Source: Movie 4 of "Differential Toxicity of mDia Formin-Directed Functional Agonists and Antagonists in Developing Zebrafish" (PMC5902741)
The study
The authors put drugs that inhibit or activate mDia formins (proteins that assemble actin filaments and stabilize microtubules) into the medium of zebrafish embryos from 2 days post-fertilization, and screen for effects on body shape, heart and circulation.

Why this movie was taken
It is one of a series on blood flow, covering untreated, vehicle (DMSO) and several doses of SMIFH2, a small molecule formin inhibitor. Here a 48 h post-fertilization embryo was treated for 4 h with 1 µM SMIFH2, anaesthetised with tricaine and imaged live for 10 s. Single greyscale transmitted-light view, no fluorescent marker; strain not stated for this movie. The field shows the cardinal vein near the urogenital opening and the yolk extension (the paper is inconsistent on which side of the extension). 150 frames; the printed clock runs from 1:08:32 to 1:08:42 PM, so about 0.07 s per frame. Scale bar 100 µm.

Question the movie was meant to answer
What does blood flow in this region look like after 4 h in this dose of SMIFH2?

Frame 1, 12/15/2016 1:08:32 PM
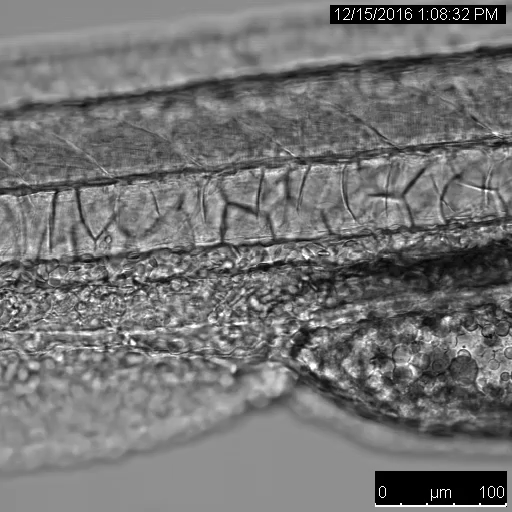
This is the trunk-to-tail junction of a two-day zebrafish, with the head toward the yolk-extension end. Large vacuolated cells fill the notochord and press against one another, so their boundaries form struts across the rod; the probable spinal cord, overlain by oblique muscle-segment boundaries, lies dorsal to it. Just ventral runs the dorsal aorta, then the cardinal vein, with the gut and pronephric ducts converging on the urogenital opening at the notch behind the yolk extension.

Normally at this age, each heartbeat drives nucleated red cells tailward through the aorta in pulses, and the vein returns them headward more smoothly. Formins build actin filaments that support heart contraction, endothelial junctions and red cell shape, so SMIFH2 could alter flow at the pump, the vessel wall or the blood itself. It can also inhibit some myosins, so an effect would not by itself implicate mDia.

After 4 h at 1 µM, the notochord and tissue layers look intact, with no obvious swelling or pooled blood. Oval profiles, probably red cells, occupy the aorta, and rounded cells crowd the venous region, where blood and surrounding tissue are hard to separate. The channels therefore appear to contain blood, but one frame cannot show whether it is moving.

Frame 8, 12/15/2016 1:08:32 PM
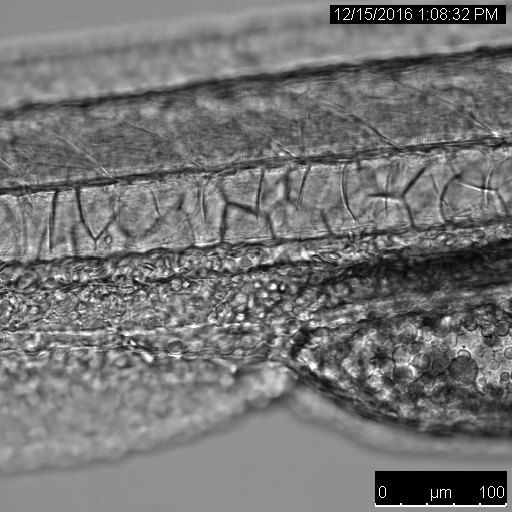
Blood is circulating in this embryo, tailward in the aorta and headward in the vein. Aortic red cells first move tailward by ever shorter steps, slowing from about 130 to 65 µm/s, then jump so far between frames that single cells can hardly be matched, while the notochord cell boundaries stay put. One stroke of the heart is dying away and the next arriving, so the pump still works after 4 h in SMIFH2.

Rounded cells dorsal to the urogenital opening and profiles in the ventral channel on its tail side belong to one stream, which moves headward at roughly 180-290 µm/s without stopping. This is venous return rising from the caudal vein into the cardinal vein. Much of the granular tissue between that channel and the aorta keeps its pattern, so the earlier note probably misread some stationary cells as venous blood; they may belong to the caudal blood-forming tissue.

Side branches are perfused too: red cells climb the most headward intersegmental vessel in view and descend the next one tailward. A single surge gives no heart rate, and a mild slowing cannot be excluded.

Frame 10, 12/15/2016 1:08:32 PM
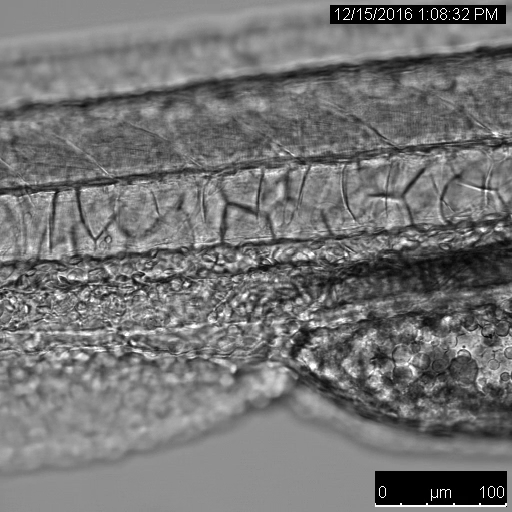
The aorta is slowing after a heartbeat, and over about a seventh of a second none of its red cells appears stuck to the wall. Their tailward steps shorten to about 15 µm per frame, and some profiles are narrow while others are rounder. The flattened, nucleated cells are probably turning as they travel, showing first an edge and then a face.

On the venous side, the bright, rounded cells dorsal to the urogenital opening have given way to others as the stream runs headward at close to its fastest, near 290 µm/s. An oval that stood out in the ventral channel is still there but fainter while blood passes it, so it is more likely a fixed cell or part of the wall than a red cell in transit. It does not block the channel.

Cells between the aorta and this channel hold position, which supports reading them as resident tissue, perhaps blood-forming, rather than stalled blood. A bright one just below the aortic floor also holds, though this interval is too short to tell a resident from a very slow cell.

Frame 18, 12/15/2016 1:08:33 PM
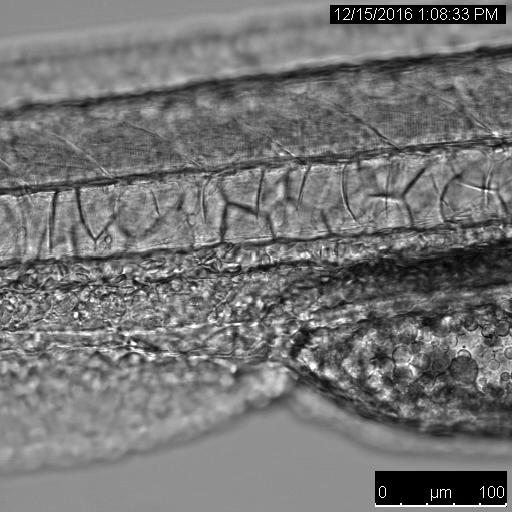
A complete slow phase and the next heartbeat pass through the aorta in this half-second. Its red cells step tailward more and more slowly, down to about 60 µm/s, then surge over the last few frames, when cells jump too far to be matched. A group of edge-on cells beneath the notochord at the end was carried in by that surge, so it cannot be followed.

The pulse also reaches side branches. A small round profile appears over the notochord late in the interval and shifts dorsally, as a red cell does in an intersegmental artery climbing from the aorta between muscle blocks. Another climbs such a vessel nearer the tail, and a third descends one nearer the head, so both rising and returning branches already carry blood.

Dorsal to the urogenital opening, the rounded venous cells keep being replaced, and return slows slightly before quickening with the beat. Within the tissue below the aorta, the bright cell has begun to creep headward, and others newly appear nearer the tail. My earlier reading of this tissue as wholly resident was too broad: some blood passes through it.

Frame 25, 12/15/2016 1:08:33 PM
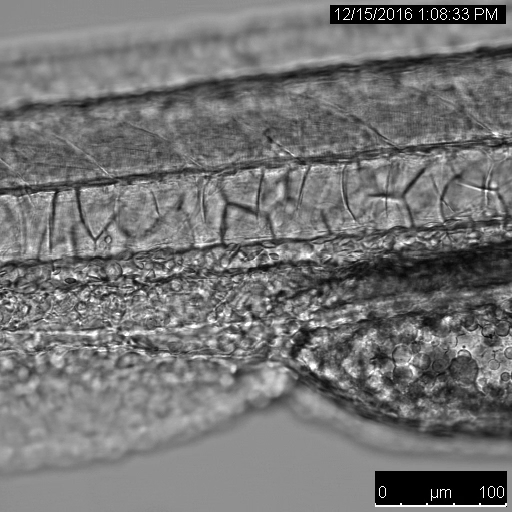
Arterial blood is moving tailward, slowing between heartbeats and then surging again. A cluster of edge-on red cells beneath the notochord can be followed toward the tail, its steps shortening from about 12 to 4 µm per frame before the pattern is abruptly replaced by rounder, face-on cells and a dark oval cell nearer the tail. This is the third surge so far, each arriving about 0.6 s after the last, so the flow is pulsatile and close to 95 beats per minute.

A dark profile now sits along an oblique muscle-segment boundary dorsal to the notochord and moves down it toward the trunk vessels. It is probably a red cell descending an intersegmental vein, while cells in other segments climb; the earlier profile over the notochord has moved on dorsally.

Rounded venous cells near the urogenital opening keep changing. A bright cell just below the aortic floor moves slowly headward toward the cardinal vein, less than one cell width in this interval. It is more likely a cell creeping through a narrow venous channel than a resident cell brightening and dimming.

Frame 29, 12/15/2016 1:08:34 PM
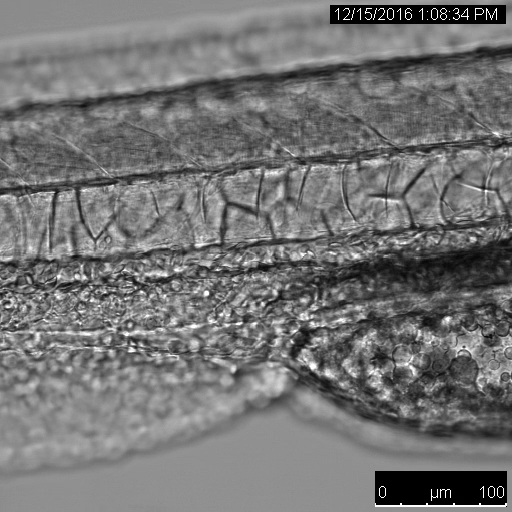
The surge passes through the aorta and is already fading by the end of the interval. Aortic red cells are rearranged completely from one frame to the next at first, then their tailward steps shorten to about 13 µm per frame. The smeared, crowded look late in the interval comes while the cells are slowing, so it probably reflects overlap and cells leaving focus, not speed. How far cells move between frames is the safer sign of the beat.

The dark profile along the muscle-segment boundary moves ventrally out of view, and a second appears dorsal to it. These are probably successive red cells descending an intersegmental vein rather than one cell climbing.

Venous cells dorsal to the urogenital opening are replaced from frame to frame, and return runs at its fastest just after the aortic surge. The bright cell below the aortic floor creeps on headward. In the ventral channel, an oval profile stays in place while blood streams past, as a fixed cell or part of the wall would.

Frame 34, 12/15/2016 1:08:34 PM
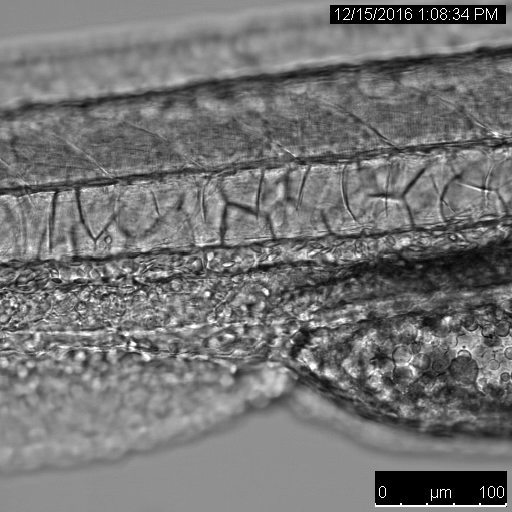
The aorta slows to its minimum between heartbeats and then surges again. Its red cells step tailward by ever shorter distances, down to about 4 µm per frame or 60 µm/s midway through the interval, when edge-on and face-on ovals can be followed one by one. In the last frames they leap ahead as the next stroke arrives. The notochord boundaries stay in place throughout, so the change belongs to the blood. This surge keeps the spacing of those before it, so the heart is beating regularly, but any mild effect of SMIFH2 still needs the controls.

Venous cells dorsal to the urogenital opening turn over in fast and slow arterial phases alike, so return does not stop. The bright cell below the aortic floor nearly pauses, after moving several micrometres headward in the preceding second. The oval in the ventral channel stays put while profiles around it change; it is probably wall or an adherent cell, and is not blocking flow.

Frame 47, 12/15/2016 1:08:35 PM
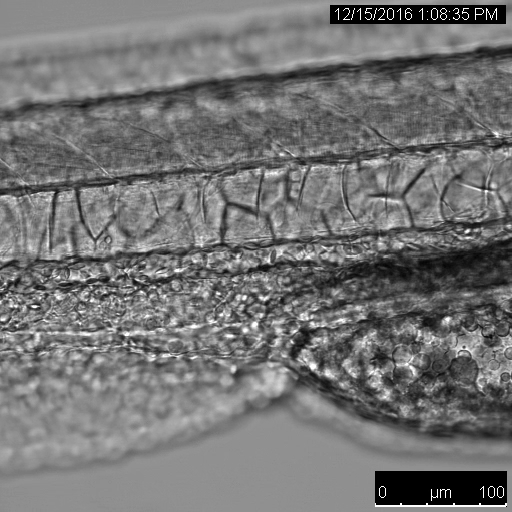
The aorta completes one more beat and starts slowing from another, so the flow is repeatedly and regularly pulsatile. The interval opens in a surge, the tailward steps of the red cells shorten to about 4 µm per frame near its middle, a new surge follows, and cells are slowing again at the end. Slow phases so far are about 0.63 s apart, or roughly 95 beats per minute, and none becomes a stall.

On the venous side, rounded cells dorsal to the urogenital opening keep arriving, and the stream quickens about a tenth of a second after each aortic surge. The heartbeat is therefore still felt in the vein, in a damped form.

The oval in the ventral channel keeps its place and varies only in contrast as blood passes, so it is probably a resident or wall-attached cell.

Two small round profiles now lie over the mid-notochord, having come down from the dorsal side. They are probably red cells in file in an intersegmental vein.

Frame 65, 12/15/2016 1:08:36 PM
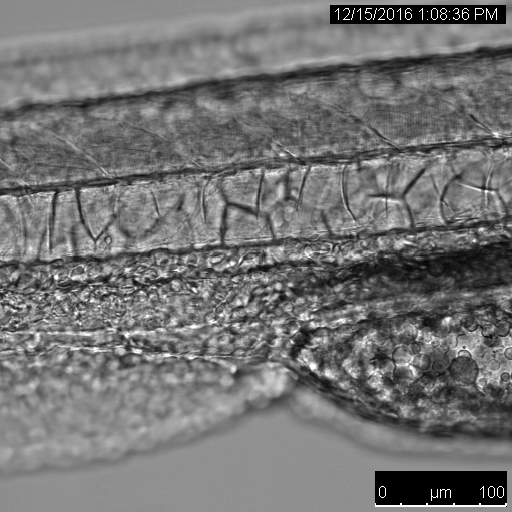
Two more heartbeats drive blood through the whole circuit. The aortic red cells slow to about 60-70 µm/s twice and surge twice, always tailward, with no stall. They look thin and edge-on at first and broader and more overlapping later, but the vessel stays about equally filled with moving cells, so this is probably more cells turning face-on rather than a denser load.

Dorsal to the urogenital opening, bright rounded cells are replaced by darker, less distinct profiles as venous return continues. Most rounded cells beneath the aortic floor hold their place, again supporting resident tissue. The bright cell among them has reached the cardinal vein, and a second one starts along the same path, so a narrow channel there carries single, slow blood cells.

The oval in the ventral channel fades and reappears in the same place, which supports a fixed cell seen through passing blood.

The paired round profiles over the notochord creep ventrally at about 15 µm/s, close behind one another. An intersegmental vein can thus carry red cells more than ten times slower than the main vein while the heart beats normally.

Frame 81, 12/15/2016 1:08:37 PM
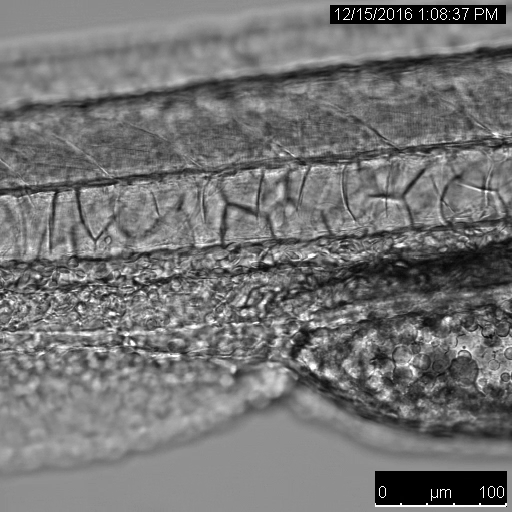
The heart delivers two more beats, and a surge is passing through the aorta as the interval ends. Red cells slow to about 65 µm/s, leap tailward, slow again and leap once more, while the notochord boundaries stay in place. The crowded, poorly outlined cells at the end coincide with the second surge, though overlap could contribute.

Rounded cells dorsal to the urogenital opening brighten, thin out and are replaced, so venous return does not stop. In the ventral channel, the fixed oval shows with varying clarity as blood passes it.

The paired round profiles over the mid-notochord reach its ventral edge and are gone, as red cells draining down an intersegmental vein would be. Another dark profile starts down the muscle-segment boundary behind them, so the same vessel keeps receiving cells from the dorsal side. A smaller round profile where two notochord boundaries meet stays fixed throughout, so it is probably resident, and any earlier note counting it as a red cell was wrong.

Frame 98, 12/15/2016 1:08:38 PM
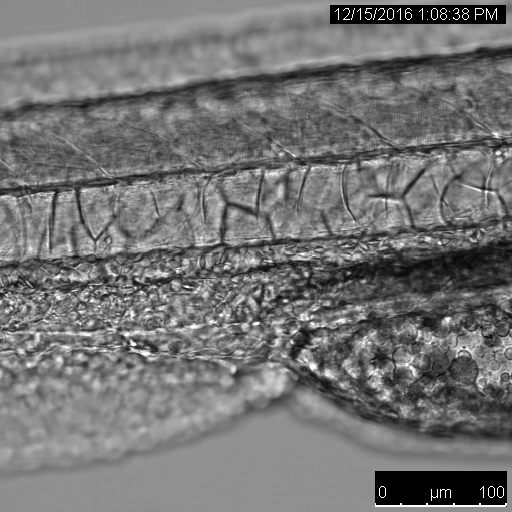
The aorta passes through two slow phases with a surge between them, keeping the beat seen before. Red cells slow from the preceding surge to about 60-70 µm/s, leap tailward, slow again until closely packed small ovals can be told apart beneath the notochord, and begin to quicken at the end. They are again both edge-on and face-on, with no obvious clumping or sticking to the wall after 4 h in SMIFH2, but a mild change in speed cannot be judged here.

Dorsal to the urogenital opening, dark-edged venous cells are replaced by finer ones, so blood continues to return. A dark mark at a fixed point in the ventral channel grows prominent late on, probably a wall structure whose contrast changes as cells pass. In the tissue above it, a few red cells in file begin to creep headward at under 20 µm/s through a narrow side channel.

Bright spots over the headward notochord move dorsally and a round profile follows on the muscle-segment boundary above, as red cells climbing an intersegmental artery from the aorta would. Cells also climb in segments nearer the tail.

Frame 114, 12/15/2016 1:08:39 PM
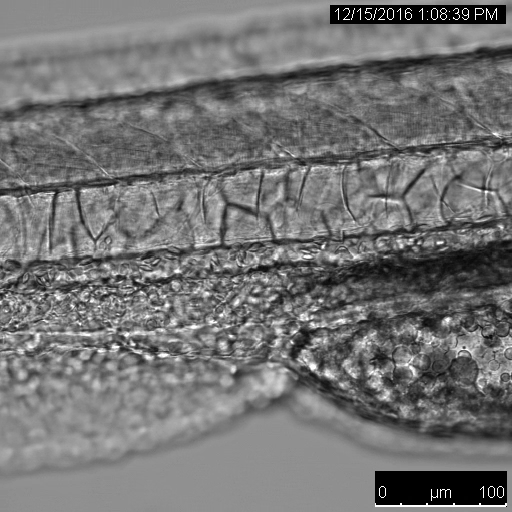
Two surges cross the aorta in this second, at the spacing seen before, with a slow phase of about 65 µm/s between them and another approaching at the end. Closely packed ovals look more slender and edge-on later, with some clear plasma between small groups. The moving cells fill the vessel much as before, so this is more likely a change in which way the flattened cells face than a thinner stream.

Dorsal to the urogenital opening, bright and dark venous cells keep replacing one another. A bright rounded cell appears briefly in the ventral channel nearby and is gone in the next view, as expected for passing blood. The dark profile at this channel's tailward end varies in place, so it is probably a fixed wall structure.

The round profile on the headward muscle-segment boundary and the bright spots below it move on dorsally, and more cells climb behind them, supporting an intersegmental artery. In the tissue between aorta and ventral channel, the few cells in file keep creeping headward, as does a bright cell just below the aortic floor.

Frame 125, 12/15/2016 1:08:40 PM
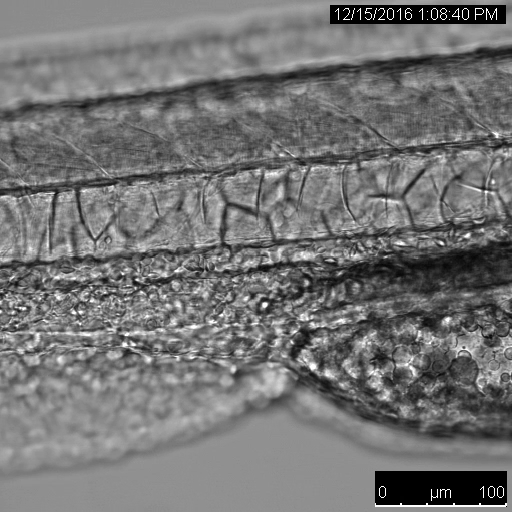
The aorta goes from one slow phase through a surge to the next, and its cells still travel tailward. Slender red cells are replaced over the surge by mixed edge-on and rounder ones. Late in the interval a tight edge-on group appears beneath the notochord and can be followed one short step, about 5 µm, toward the tail, as expected near the slowest point of the beat.

Venous return continues: bright, rounded cells dorsal to the urogenital opening change from view to view and end as a dark-edged group around one very bright cell. The dark profile at the ventral channel's tailward end stays throughout while cells beside it change, supporting a fixed wall structure.

A round profile sits over the mid-notochord, where paired ones came down before, and moves ventrally only a few micrometres, so flow in that intersegmental vein nearly pauses although the heart keeps beating. Bright spots meanwhile climb toward the headward muscle-segment boundary. After 4 h in SMIFH2, arterial and venous side branches both carry red cells intermittently.

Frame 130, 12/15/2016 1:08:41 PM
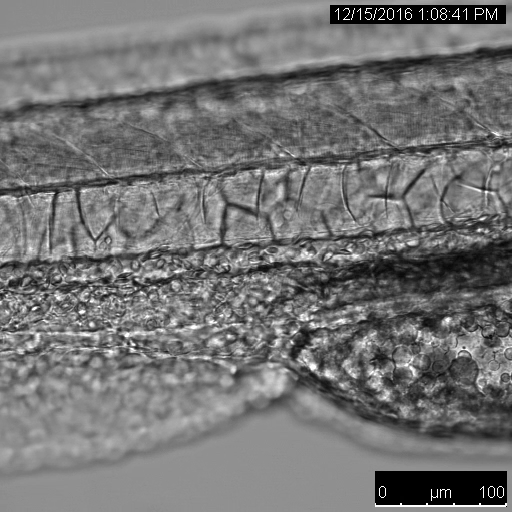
The aorta seems to pass from a slow phase into a faster one. The edge-on red cells beneath the notochord barely advance at first, then the group breaks up. A similar group appears farther tailward two views later, although these may be different cells. Sharp, slender cells are distinct again by the end, so no stall develops. This is consistent with the tailward, pulsatile flow seen before, but the interval is too short to time a beat.

Dorsal to the urogenital opening, the very bright cell disappears at once and finer rounded cells replace its group, so the vein keeps returning blood. Dark and bright profiles also come and go in the ventral channel, whose tailward wall mark stays put.

Bright spots over the headward notochord give way to one near its dorsal edge, then a dark mark on the muscle-segment boundary above. This order suggests a red cell climbing an intersegmental artery, though its identity across views is uncertain.

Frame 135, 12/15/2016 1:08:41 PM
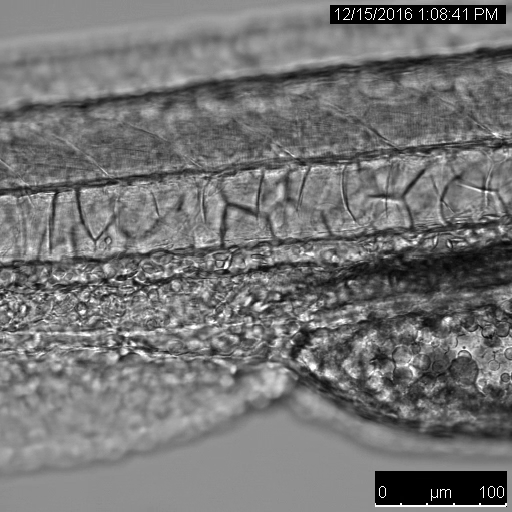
The aorta goes through another fast-to-slow change, consistent with one more pressure pulse. Slender red cells that were distinct at first give way within a frame or two to broader, softer, overlapping profiles. By the end a sharp edge-on group has appeared beneath the notochord, and it can be followed a short step tailward, as flow falls to about 65 µm/s between beats. These cells still travel separately, without an obvious plug or wall attachment.

Venous return continues over the same interval. Bright cells crowd in dorsal to the urogenital opening and, in several frames, look elongated along an oblique line. They are probably flattened cells seen edge-on and aligned with blood rising from the ventral channel toward the cardinal vein, although blur from movement could also stretch them.

The faint round profile over the mid-notochord reaches the notochord's ventral edge and disappears, as a red cell draining down an intersegmental vein would. The two small rings at the more tailward notochord junction both stay in place, so both are probably resident.

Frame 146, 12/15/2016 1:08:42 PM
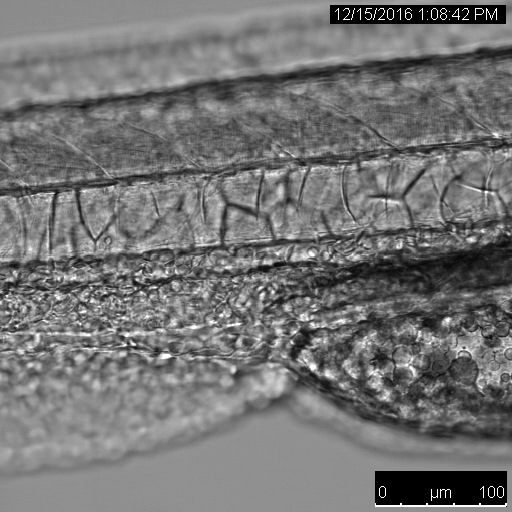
Red cells are still travelling tailward through the aorta near the end of the ten seconds, in a surge, a slow phase and the start of another surge. The sharp edge-on group beneath the notochord is lost at once in the first surge. Dark oval cells then appear along the ventral wall, and one can be followed toward the tail over several frames, its steps shortening as the beat ebbs. It keeps pace with the stream beside it and moves away, which argues against lasting adhesion. By the end, slender cells in mixed orientations fill the aorta, without a stall.

Venous return changes from bright, oblique cells to finer and darker profiles, then to a rounded cluster dorsal to the urogenital opening, all moving headward.

Side branches remain busy: red cells climb the headward intersegmental artery while several descend the vein next to it, and another group descends near the tail. At 1 µM for 4 h, this embryo retains aortic, venous and side-branch flow, but a subtler SMIFH2 effect needs comparison with controls.

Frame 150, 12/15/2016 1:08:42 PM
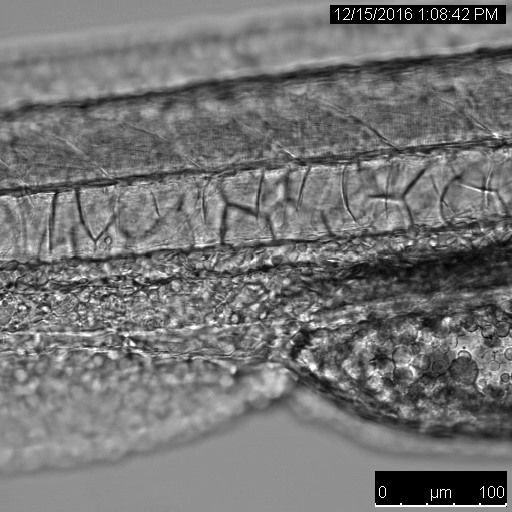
Blood is still flowing as the recording ends, and the aorta is slowing from its last surge. Its crowded red cells are rearranged over the first frames, then an edge-on group beneath the notochord moves about one cell length tailward into the last frame. A very dark oval cell on the aortic floor moves tailward over the last three frames, by about 16 and then 12 µm, in step with the stream, so it is travelling with the blood and is not adherent.

Dorsal to the urogenital opening, a dark-edged venous group around a bright cell appears and breaks up into rounded cells within two frames. In the ventral channel the fixed oval looks faint, and the dark wall mark at its tailward end stays.

Over the ten seconds, this embryo shows tailward arterial flow pulsing at about 94 beats per minute, continuing headward venous return, perfused intersegmental vessels and no sustained blockage after 4 h in 1 µM SMIFH2. Whether heart rate or flow speed is mildly altered needs the untreated and DMSO embryos, imaged under the same anaesthetic.

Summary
In this two-day zebrafish, the heart drives red cells tailward through the dorsal aorta and the caudal and cardinal veins return them headward. Both limbs ran without a stall for the whole recording (1:08:32-1:08:42), while the notochord stayed still. Aortic cells slowed to about 65 µm/s and then surged, probably beyond 400 µm/s, sixteen times at even spacing, giving a heart rate near 94 per minute. Venous cells moved headward at about 160-300 µm/s, quickening roughly 0.1 s after each aortic surge.

Red cells also climbed some intersegmental vessels, ran tailward along the dorsal longitudinal vessel and descended others. Most rounded cells between the aorta and the ventral vein held position and are probably resident tissue, but single blood cells crept headward among them through narrow channels. The aorta's cell load did not change measurably. No lasting stall, plug or pooled blood appeared in the main vessels.

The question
This movie answers the question for one embryo: after 4 h in 1 µM SMIFH2 the region keeps pulsatile, tailward arterial flow, continuous headward venous flow and perfused side branches. In the companion movies, also one embryo each, heart rate was about 88 per minute untreated, 96 in DMSO and 93 at 0.1 µM, so 94 is not unusual. The slowest aortic phase, about 65 µm/s, was below those embryos (about 80 untreated, 110 in DMSO and at 0.1 µM), but vessel site and individual differences could explain this. At 5 µM cells crept along the aorta at about 20 µm/s, and at 10 µM they barely moved. The 1 µM embryo therefore lies near the controls. Only replicated embryos could show a mild slowing, and none of this shows that mDia was the target, since SMIFH2 also inhibits myosins [PMC8121067].

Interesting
First, ascending and descending intersegmental vessels already coexist, some apparently overlapping in the same segment, probably as left-right pairs. Primary intersegmental vessels start as arteries and some are remodelled into veins by sprouts from the cardinal vein [PMC6737902]. Confidence is high for flow direction and moderate for vessel identity; labelled endothelium would confirm the connections.

Second, flow in single side branches was uneven while the heart was regular: two cells took about two seconds to descend one intersegmental vein (1:08:35-:37), and another nearly paused there (1:08:39-:41). Small changes in vessel calibre or pressure difference could do this. Confidence is high that it happened, low on cause; control embryos and vessel diameters would test any SMIFH2 effect.

Third, single cells crept headward at roughly 7-20 µm/s between the aorta and the ventral vein, where the caudal blood-forming tissue develops. They may be red cells in a venous plexus or progenitors about to lodge. Confidence is high that they move, low on identity; red cell and progenitor reporters would distinguish them.

